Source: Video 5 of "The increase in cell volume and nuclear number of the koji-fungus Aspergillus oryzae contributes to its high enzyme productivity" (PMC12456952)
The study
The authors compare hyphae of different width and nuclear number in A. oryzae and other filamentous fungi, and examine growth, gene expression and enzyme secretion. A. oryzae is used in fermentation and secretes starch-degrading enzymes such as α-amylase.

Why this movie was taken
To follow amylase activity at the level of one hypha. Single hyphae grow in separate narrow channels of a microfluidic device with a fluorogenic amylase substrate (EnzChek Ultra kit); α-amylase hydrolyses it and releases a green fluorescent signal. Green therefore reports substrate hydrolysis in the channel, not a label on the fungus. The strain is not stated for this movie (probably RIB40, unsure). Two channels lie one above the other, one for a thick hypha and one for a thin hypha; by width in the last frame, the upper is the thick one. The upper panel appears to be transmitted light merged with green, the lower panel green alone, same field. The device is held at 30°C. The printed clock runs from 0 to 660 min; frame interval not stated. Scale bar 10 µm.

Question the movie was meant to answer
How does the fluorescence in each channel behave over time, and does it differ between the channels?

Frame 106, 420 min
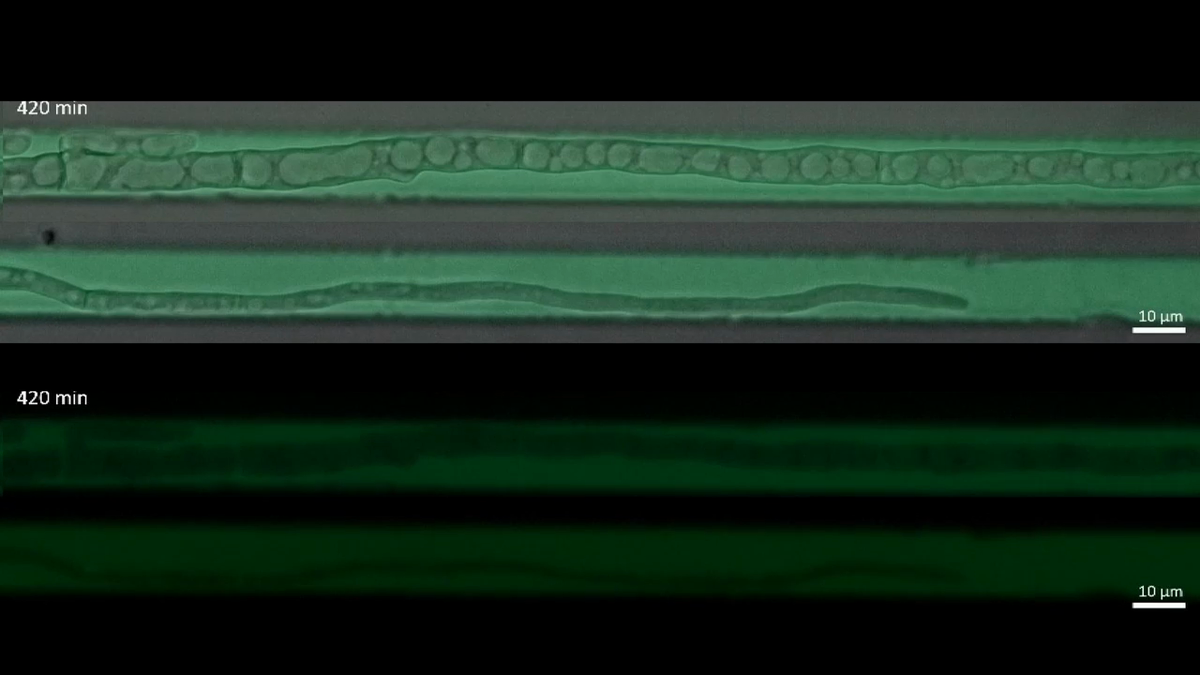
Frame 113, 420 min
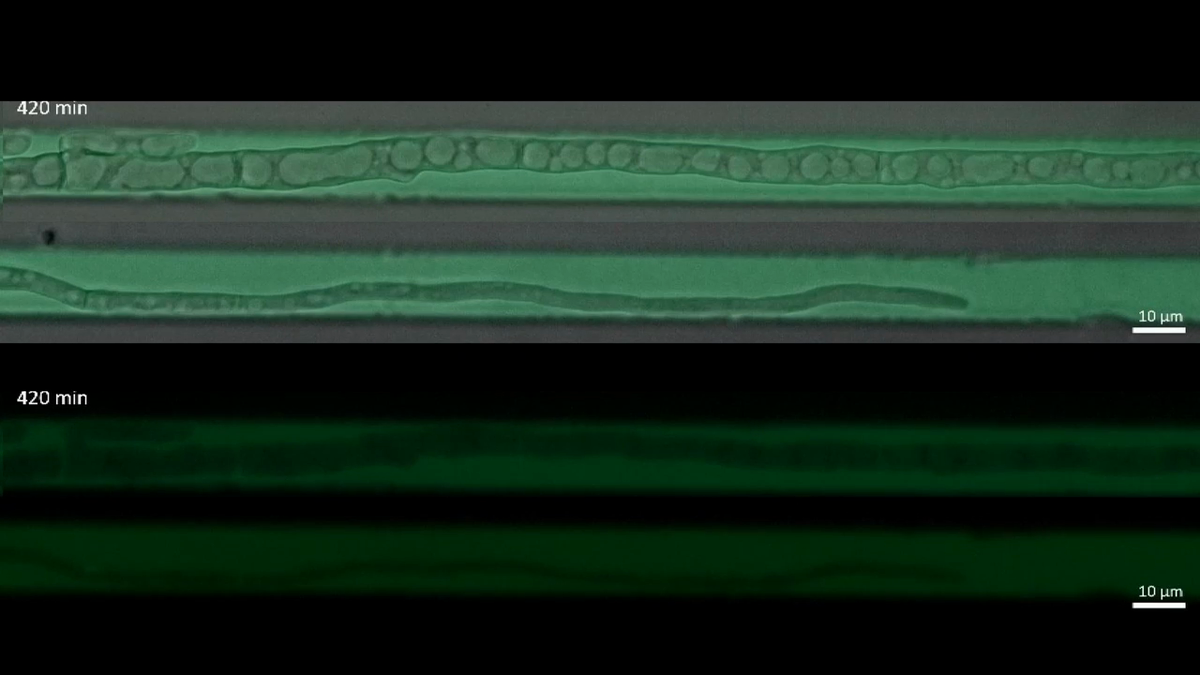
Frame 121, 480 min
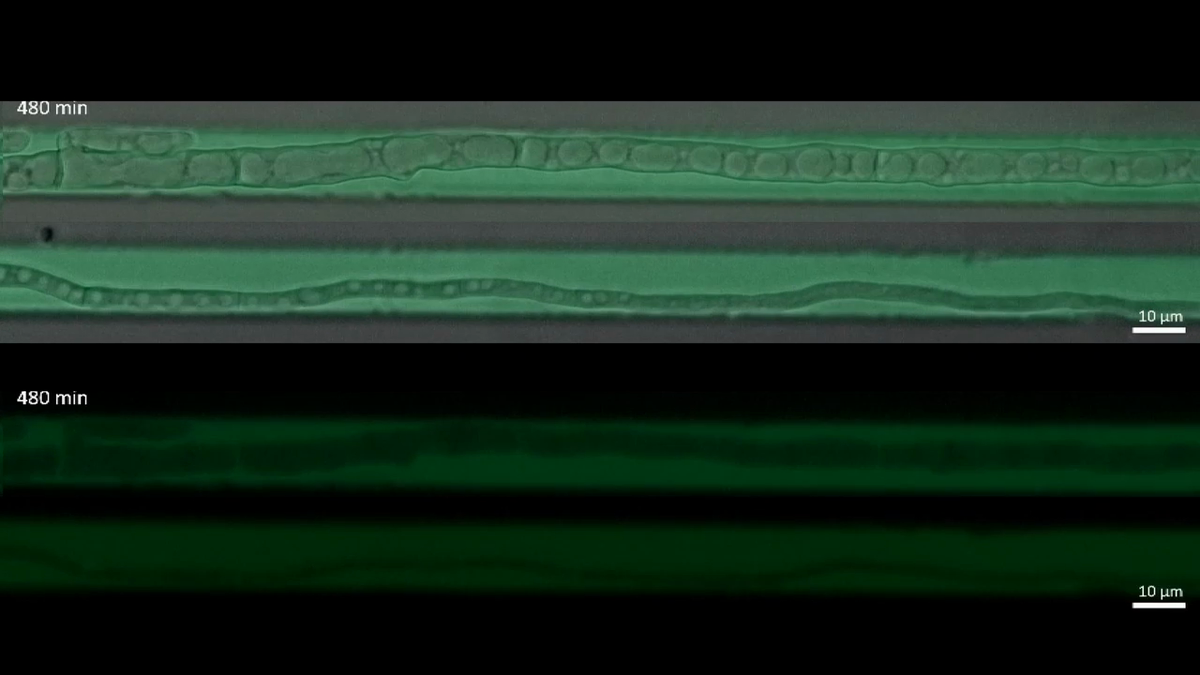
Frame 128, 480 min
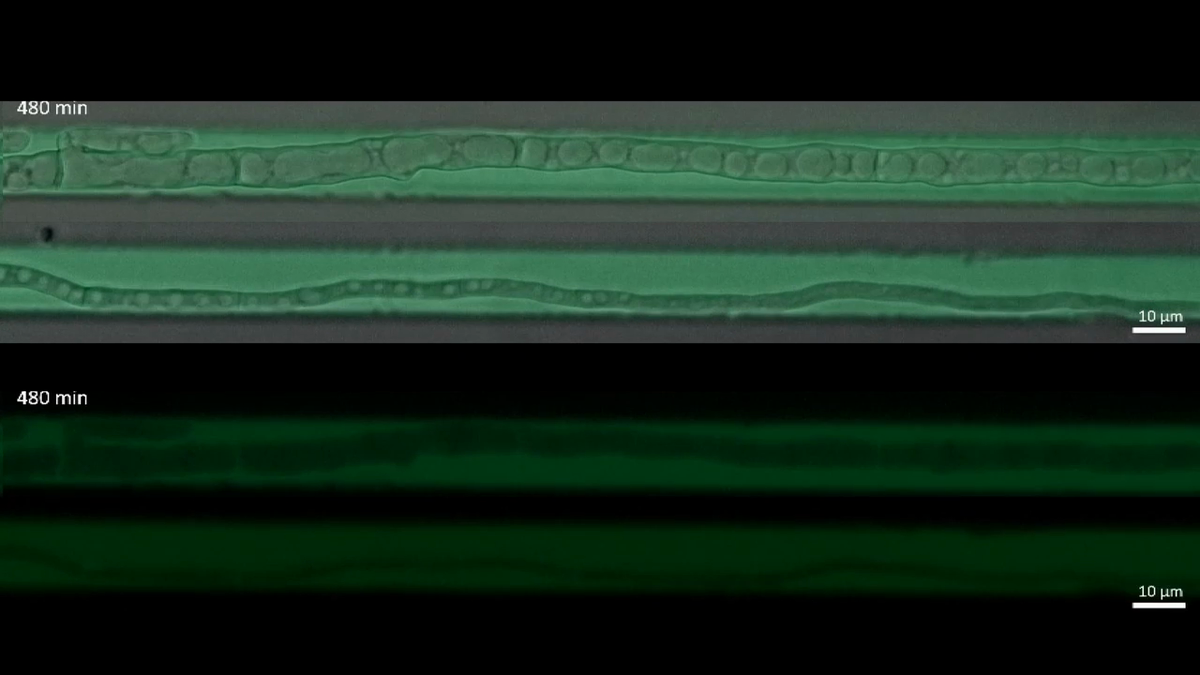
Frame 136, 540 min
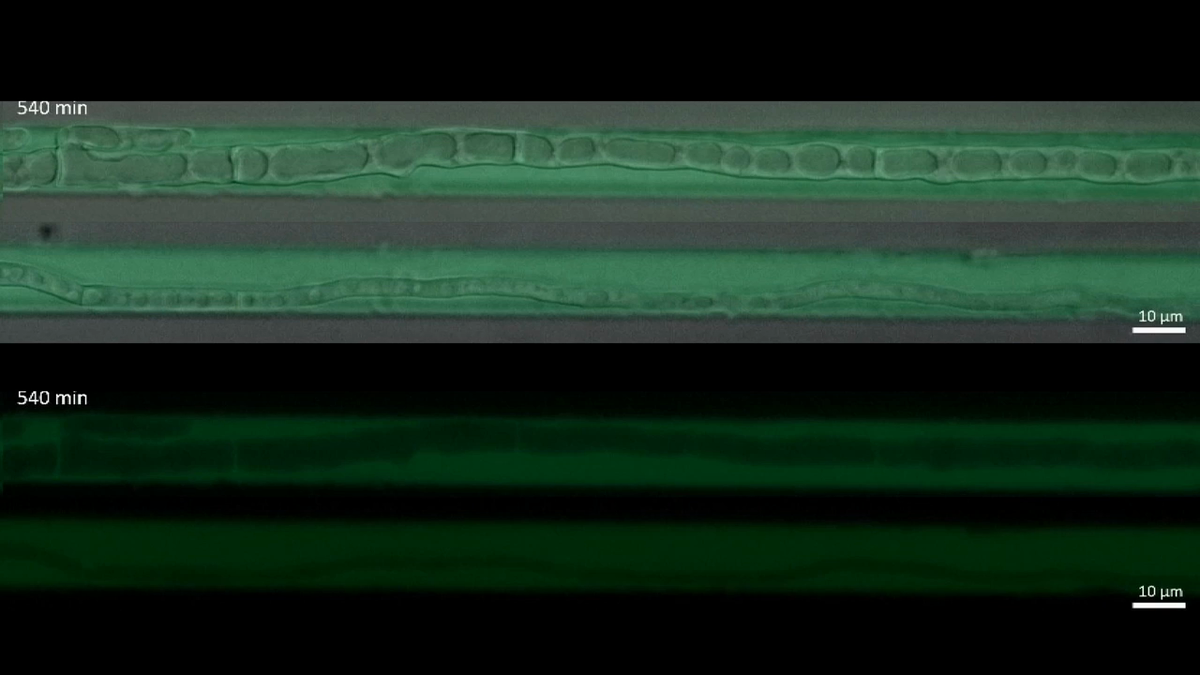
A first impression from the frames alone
Septa of the mature thick hypha become bright bands in the amylase-product signal. Seen: from about 420 min, brighter bands cross the otherwise dark tube at four cross-walls, and they strengthen through 660 min. The two older septa lead. Between 480 and 540 min the bands strengthened although the medium did not brighten, so they do not simply follow the background. Known: tagged α-amylase has been reported to reach septa in A. oryzae. Inference: septa may be sites of substrate hydrolysis or of product retention in ageing wall. They could also be gaps between rounded compartments that admit fluorescent medium. A substrate signal at septa is not anticipated by the background.

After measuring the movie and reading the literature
Cross-walls glow in the thick koji hypha
In the one thick koji-fungus hypha filmed, all four recognised cross-walls came to stand out as green lines across the darker cell while it grew in fluorescent starch; why is untested, and the simplest reading is that fluorescent medium soaks into the cross-walls or the clefts beside them.

What decides the cause is missing: no inert dye, amylase mutant, z-stack or washout exists for this movie. What follows is one thick hypha, four cross-walls, twelve hourly images.

A koji hypha is a tube divided by cross-walls, the septa. It lies in starch that turns green when alpha-amylase cuts it. The tube excludes much of the dye and looks dark. The first reader saw septa become bright lines. That is right: from 480 to 660 min, 4 of 4 septa recognised in transmitted light stand above every other place along the hypha, gaps between vacuoles included. At 660 min they stand 8 to 14 grey levels above their flanks, against at most 3.3 elsewhere. The two older ones lead.

Two details need correction. The older two are already visible at 180 min, then fall back into the noise at 240 and 360 min, so the rise is steady only later. And between 480 and 540 min, when the medium did not brighten, only 2 of 4 bands clearly strengthened, while focus changed.

The plainest account is that fluorescent medium enters the porous wall or the clefts beside it. No band in the movie exceeds its medium. Several results resist this account. From 180 to 660 min the oldest band grew 3.9-fold while the difference between medium and flank grew about 1.7-fold. Its equivalent thickness, near 1 um, is large for wall alone. In Figure 3C one wall and rim look brighter than the medium. Thickening, clefts, retention, or unknown display scaling could each supply the excess.

Local digestion is possible, since a review reports tagged alpha-amylase reaching septa of this fungus. But a soluble product should diffuse away, so a standing line would need retention too (inference). The thin hypha is no clean control: its medium stays flat, yet its walls show weak, unsteady excess in 7 of 16 measurements, which leans toward passive entry or retention. One H2B-GFP movie showed no line at a septum in the frames sampled, a weak argument against autofluorescence.

The passages read discuss only channel fluorescence. Figure 3C shows similar bands without comment, probably in another hypha; it and its supplement are the figures of this experiment, and both were opened.

Verdict: the bands are real in this hypha and go unremarked. Their cause is untested; dye access is the simplest reading. What is left as new beside the tagged-enzyme work is only a substrate signal at septa. A washout beside an inert dye of similar size would decide.

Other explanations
1. Retention of product or uncut starch in ageing wall. For: faster-than-medium rise of 2 of 4 bands; 1 bright wall in Fig. 3C, if its display is linear. Against: no band brighter than medium in Video 5; S1 and S2 dip at 240-360 min; no washout. 25%.
2. Local hydrolysis by alpha-amylase at septa. For: a review reports AmyB-EGFP flowing to septa and alpha-amylase on the cell surface. Against: soluble product should diffuse away quickly (inference), so a standing band also needs retention; weak excess at thin-hypha walls in medium that does not brighten; no enzyme control. 12%.
3. Optics, focus or display. For: focus drifts; display unknown. Against: bands persist from 480 to 660 min through different focus states. 8%.
4. Autofluorescence. Against: not seen in Video 3, exposure unmatched; bands weak until late. 3%.

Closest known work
PMC8303533 (opened, passages; nearest): a review of A. oryzae traffic reporting AmyB-EGFP and RntA-EGFP at septa and FRAP showing constant flow, citing Hayakawa 2011 (not found in PMC, not read). Same: species, enzyme, septa. Differs: tagged protein; here the signal of an amylase substrate. Left as new: only the picture of that signal at septa over time, cause unknown.
PMC10020217 (opened, passages): single-hypha microfluidic cellulase assay in T. reesei. Same kind of assay; different enzyme, substrate and species. The returned passage on whether its poorly soluble product marks hyphae was cut off, so retention of product on hyphae may already be described there.
PMC12069525 and PMC10512346 (not opened, abstract openings only): subapical secretion in T. reesei; a wall-anchored alpha-amylase in A. oryzae.

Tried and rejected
Chance bright columns or vacuole gaps: rejected from 480 min, not before 420 min. Strict proportionality to the medium: does not fit S1 and S2, but depends on unknown display scaling. Thin hypha as a negative control: failed. Four positions taken as walls exceeded the 99th percentile elsewhere in 7 of 16 measurements from 480 to 660 min (one a near tie), and x = 238 was the strongest site at 420 and 480 min (4.2, 3.3); excesses are weak and unsteady, two of these walls are late, and taking the maximum in a window favours excess. Autofluorescence: not seen in 4 frames of Video 3. Matching Fig. 3C to this movie: not resolved.

